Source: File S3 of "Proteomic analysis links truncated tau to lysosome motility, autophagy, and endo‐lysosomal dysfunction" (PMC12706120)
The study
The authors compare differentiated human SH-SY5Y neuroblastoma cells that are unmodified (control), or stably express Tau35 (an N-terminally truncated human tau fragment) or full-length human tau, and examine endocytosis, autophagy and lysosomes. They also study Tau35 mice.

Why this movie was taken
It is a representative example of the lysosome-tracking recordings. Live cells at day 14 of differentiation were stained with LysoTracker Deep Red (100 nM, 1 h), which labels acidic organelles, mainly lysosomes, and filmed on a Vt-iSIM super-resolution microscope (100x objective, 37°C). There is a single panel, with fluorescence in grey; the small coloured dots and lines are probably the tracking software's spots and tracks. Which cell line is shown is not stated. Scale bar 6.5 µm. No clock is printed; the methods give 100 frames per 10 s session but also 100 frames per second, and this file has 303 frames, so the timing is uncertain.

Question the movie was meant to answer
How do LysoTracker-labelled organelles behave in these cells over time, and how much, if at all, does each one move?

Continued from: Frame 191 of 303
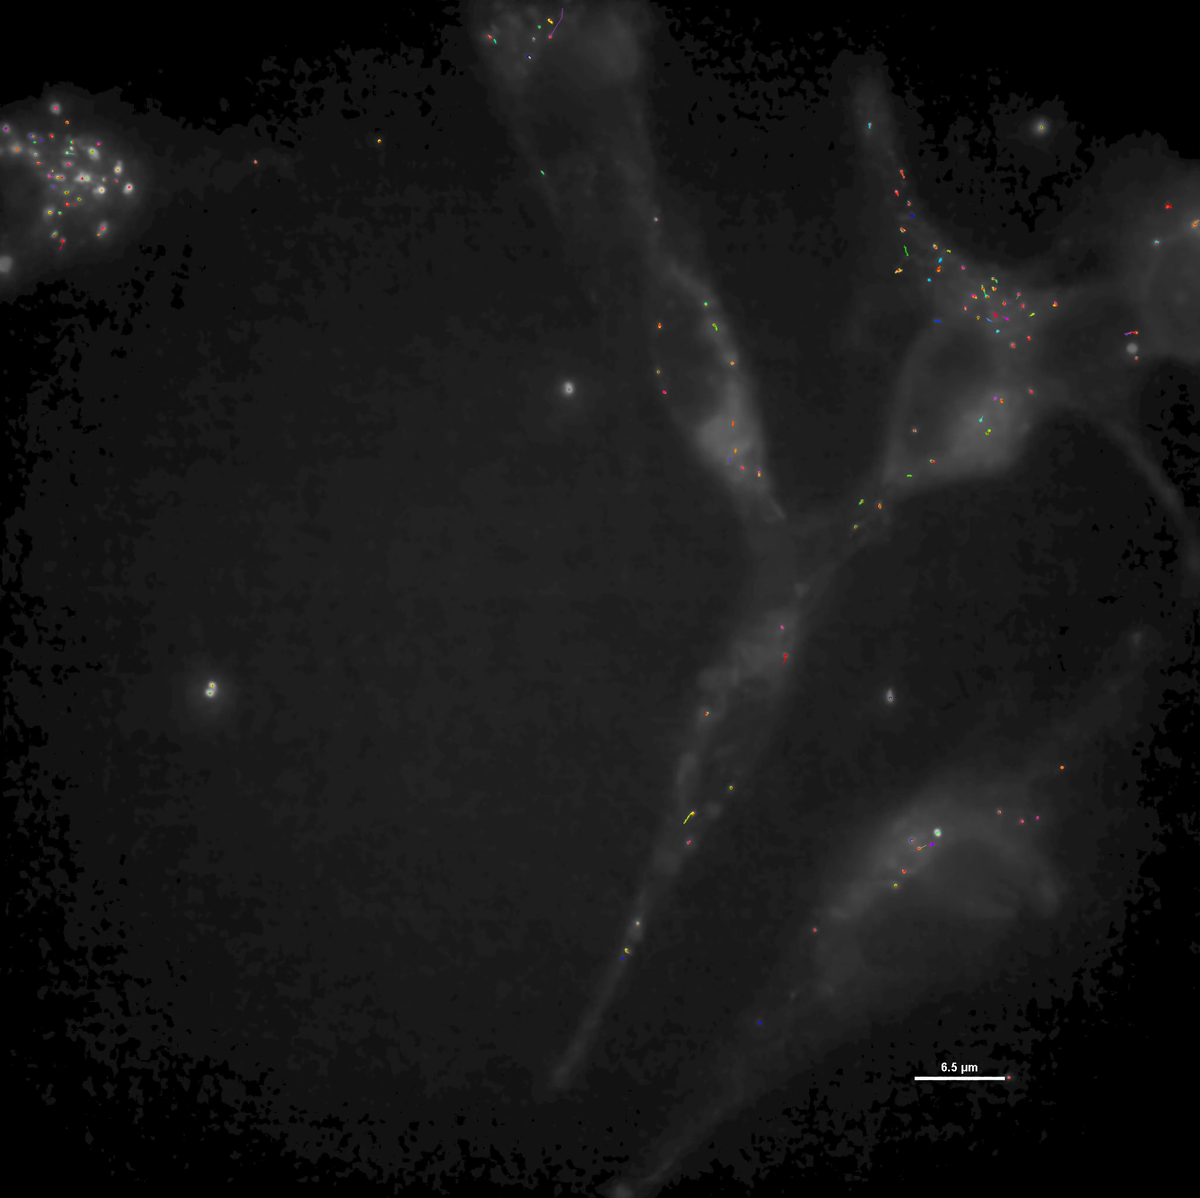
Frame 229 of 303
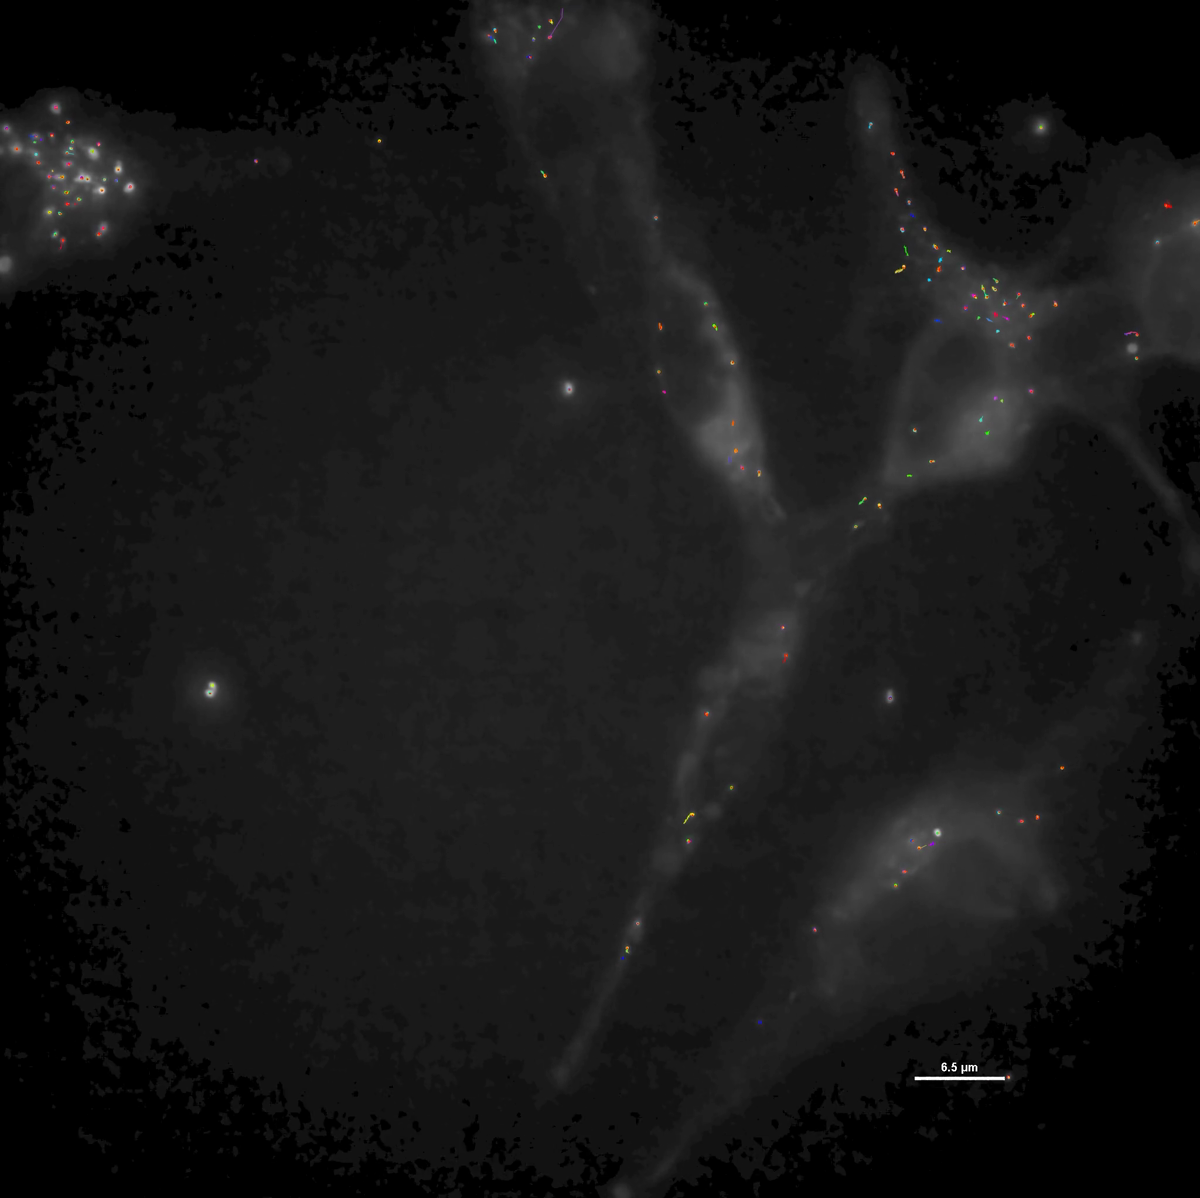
Most acidic organelles remain confined, but several now make slow, sub-micrometre moves. In the edge cell, one organelle on the margin of the bright cluster has crept about 0.4 µm across it while its neighbours stay fixed. At the outer margin at the base of the upper-right cell's process, the organelle that turned back keeps moving toward the cluster and ends about 0.7 µm from the far point of its earlier excursion. Further up that process, another has moved about 0.4 µm the opposite way, away from the soma, and where the same cell's soma narrows toward the lower process one starts edging toward the soma. These separate directions argue against drift or bulk flow and fit individual organelles pulled briefly and weakly by motors or by the structures they are tethered to.

The organelle at the base of the slender lower process has stopped creeping. The one near the right edge continues, its path bending around the bright stationary punctum. A few marks along the upper-right process have no track leading to them and are probably dim resident organelles being redetected.

The rest of the edge cell's cluster keeps its arrangement, with no obvious dispersal or loss of acidity.

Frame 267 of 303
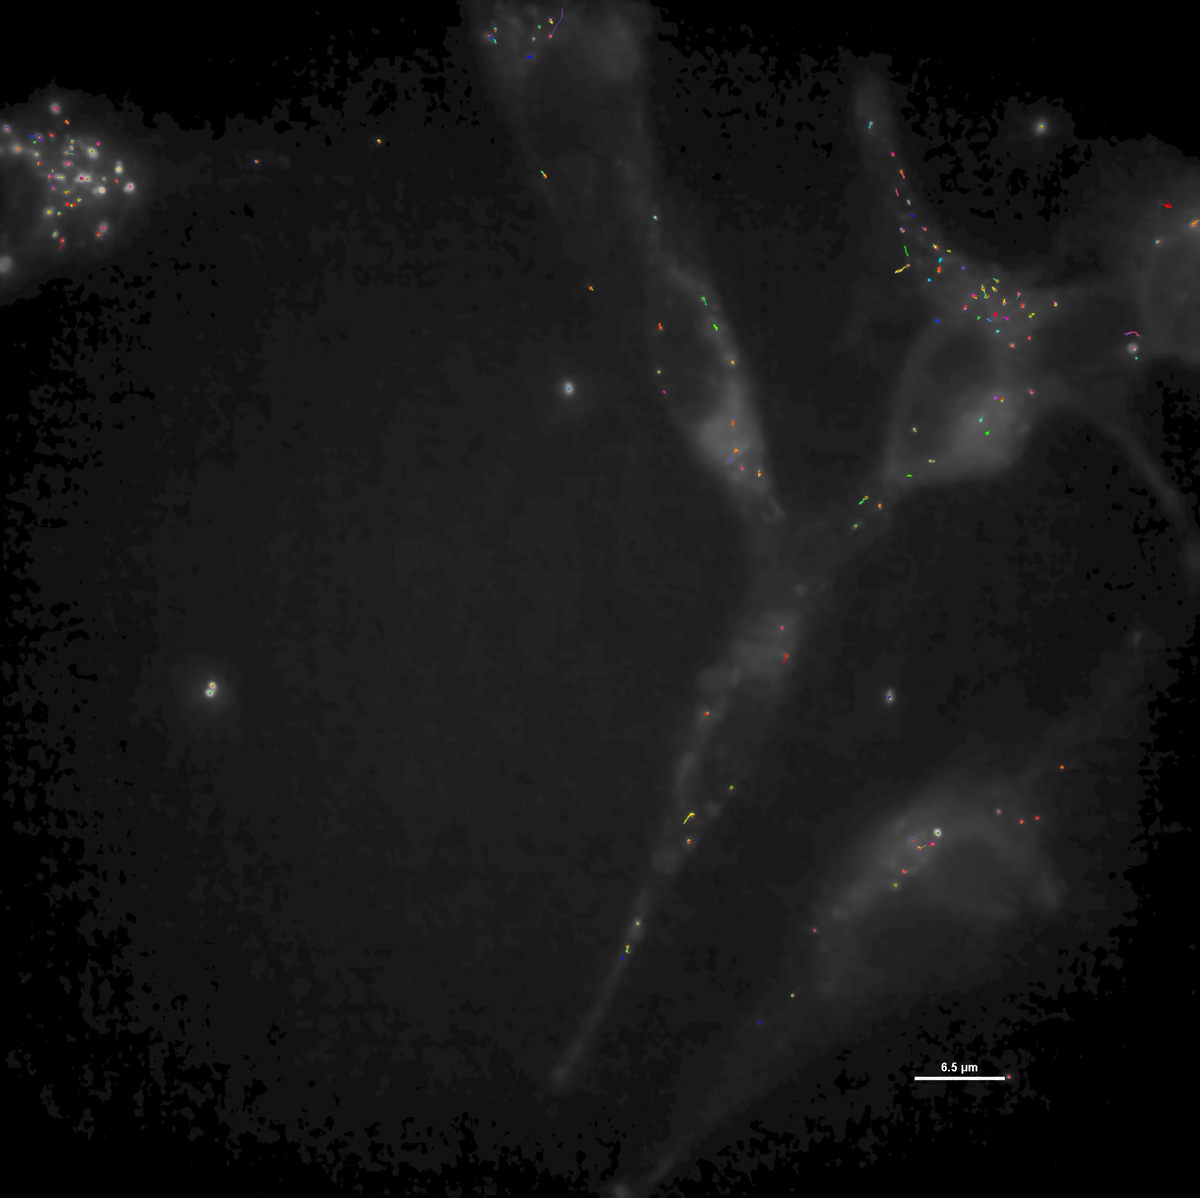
Acidic organelles remain confined almost everywhere, but one that had not moved since the start now sets off. In the central spindle-shaped cell, a bright punctum beside the probable nucleus leaves its place soon after the interval begins and creeps about 0.4 µm along the soma margin, while the puncta next to it stay still. Its brightness makes localisation or linking error unlikely. A long hold followed by a directed step is what release from a tether or a new motor engagement would produce.

The edge cell's creeping organelle continues the same way and is now about 0.7 µm from its start, a gain of about 0.08 µm/s at 10 frames per second, slow for an uninterrupted motor run, or 0.8 µm/s at 100, within the motor range. On the outer margin at the base of the upper-right cell's process, the returning organelle now lies about 1 µm from the far point of its excursion, and where that cell's soma narrows toward the lower process another has edged roughly 0.7 µm toward the soma.

New marks on the top cell's processes and on the lower cell's tapering end fall on faint puncta already visible at those places, so these are residents detected late rather than arrivals. The rest of the edge cell's cluster keeps its arrangement.

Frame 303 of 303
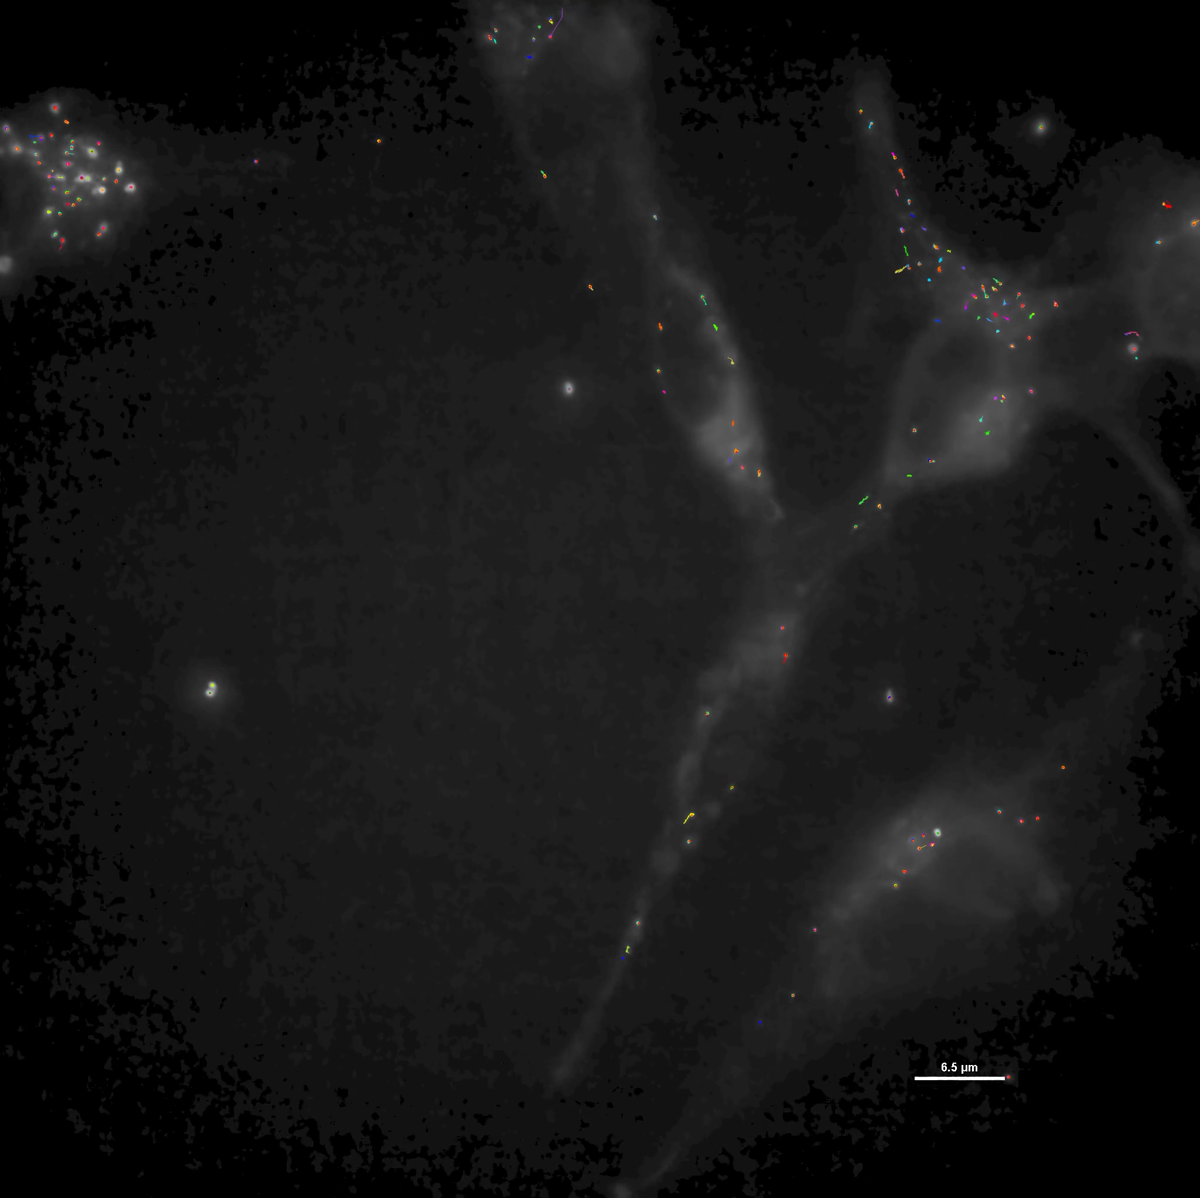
Acidic organelles end the recording much where they began, and the last interval brings no new transport. The two late movers slow down: the edge cell's organelle finishes about 0.85 µm from its start, and the bright one in the central spindle-shaped cell about 0.5 µm from where it sat for most of the movie. The organelle on the outer margin at the base of the upper-right cell's process barely advances beyond 1 µm. Slowing after about a micrometre favours stop-start pulling or a tether reaching its limit over a sustained motor run. A new mark near the far end of that process has no track leading to it, so it is probably another resident organelle detected late.

Across the movie, most organelles, including nearly all of the edge cell's bright perinuclear cluster, move little, and a few shift by about 0.4–1 µm, in different directions. The 2 µm track in the top cell joins separate organelles and is not a run. Whether this confinement reflects tau on microtubules, tethering or crowding, or merely a recording as short as 3 s, cannot be decided without the line's identity, the timing and matched controls.

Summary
Differentiated SH-SY5Y cells sort and degrade endocytosed and autophagic cargo in lysosomes and late endosomes. Their V-ATPase acidifies these organelles, which traps LysoTracker. In neurons generally, dynein and kinesins move them along microtubules, interrupted by long pauses and tethering.

Here, acidic organelles stayed almost entirely in place from frame 1 to frame 303, about 30 s at 10 frames per second or 3 s at 100. One cell kept a dense, bright perinuclear cluster, while the others held fewer or dimmer puncta near the nucleus and along processes.

A few organelles made real but short, slow moves. One at the base of the upper-right cell's process moved about 0.7 µm toward the soma (frames 42–84). One at the base of the slender lower process crept about 0.9 µm by frame 191, then stopped. In the edge cell's cluster, one shifted about 0.85 µm (frames 175–303), and in the central spindle-shaped cell a bright one left its place near frame 235 and moved about 0.5 µm. Another in the upper-right cell went outward and then reversed (from about frame 185). Bright puncta faded only slightly, no more than the whole field, so bleaching is enough to explain it and there is no obvious loss of acidity.

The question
The movie answers this partly. Most LysoTracker-labelled organelles barely move: of 55 distinct puncta that could be followed to the end, half shifted by less than about 0.1 µm and only a handful by 0.4 µm or more. The largest real displacements are about 1 µm. The longest track, about 2 µm in the top cell, is not transport: it jumps about 1.6 µm in one frame (10 to 11) onto a punctum already present. Fixed extracellular puncta argue against stage drift.

The movie does not give reliable speeds, because the frame rate is uncertain, or a firm moving fraction, because dim puncta are lost, redetected and sometimes mislinked. It shows confinement without its cause. Tau35 slowed LysoTracker puncta in primary cortical neurons (PMC11335226), but with the line unstated and no matched control, this movie says nothing about the effect of Tau35 or full-length tau.

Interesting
1. The edge cell holds far brighter, more crowded acidic organelles than its neighbours (all frames). This could mean more lysosomes, stronger acidification, or only a different focal depth. The difference is clear, its cause is not. Z-stacks with LAMP1 and a ratiometric pH probe would test it.

2. The upper-right cell clusters its puncta at the base of its process, while its brightest diffuse signal lies on another side of the nucleus (all frames). The haze could be weakly acidic Golgi or endosomes, membrane-rich cytoplasm or out-of-focus lysosomes. I am moderately sure of the separation and unsure of its identity. Golgi and centrosome markers, and bafilomycin to test acid dependence, would help.

3. Within one process of the upper-right cell, organelles creep in opposite directions (frames 42–250), and in the edge and central cells one moves while its neighbours stay still (frames 175–303). This favours separate motor or tether forces over bulk cytoplasmic flow. I am fairly confident of the movements and unsure of the force. Imaging microtubules and endoplasmic reticulum for longer, with nocodazole or dynein inhibition and fixed-cell controls for localisation error, would separate these.

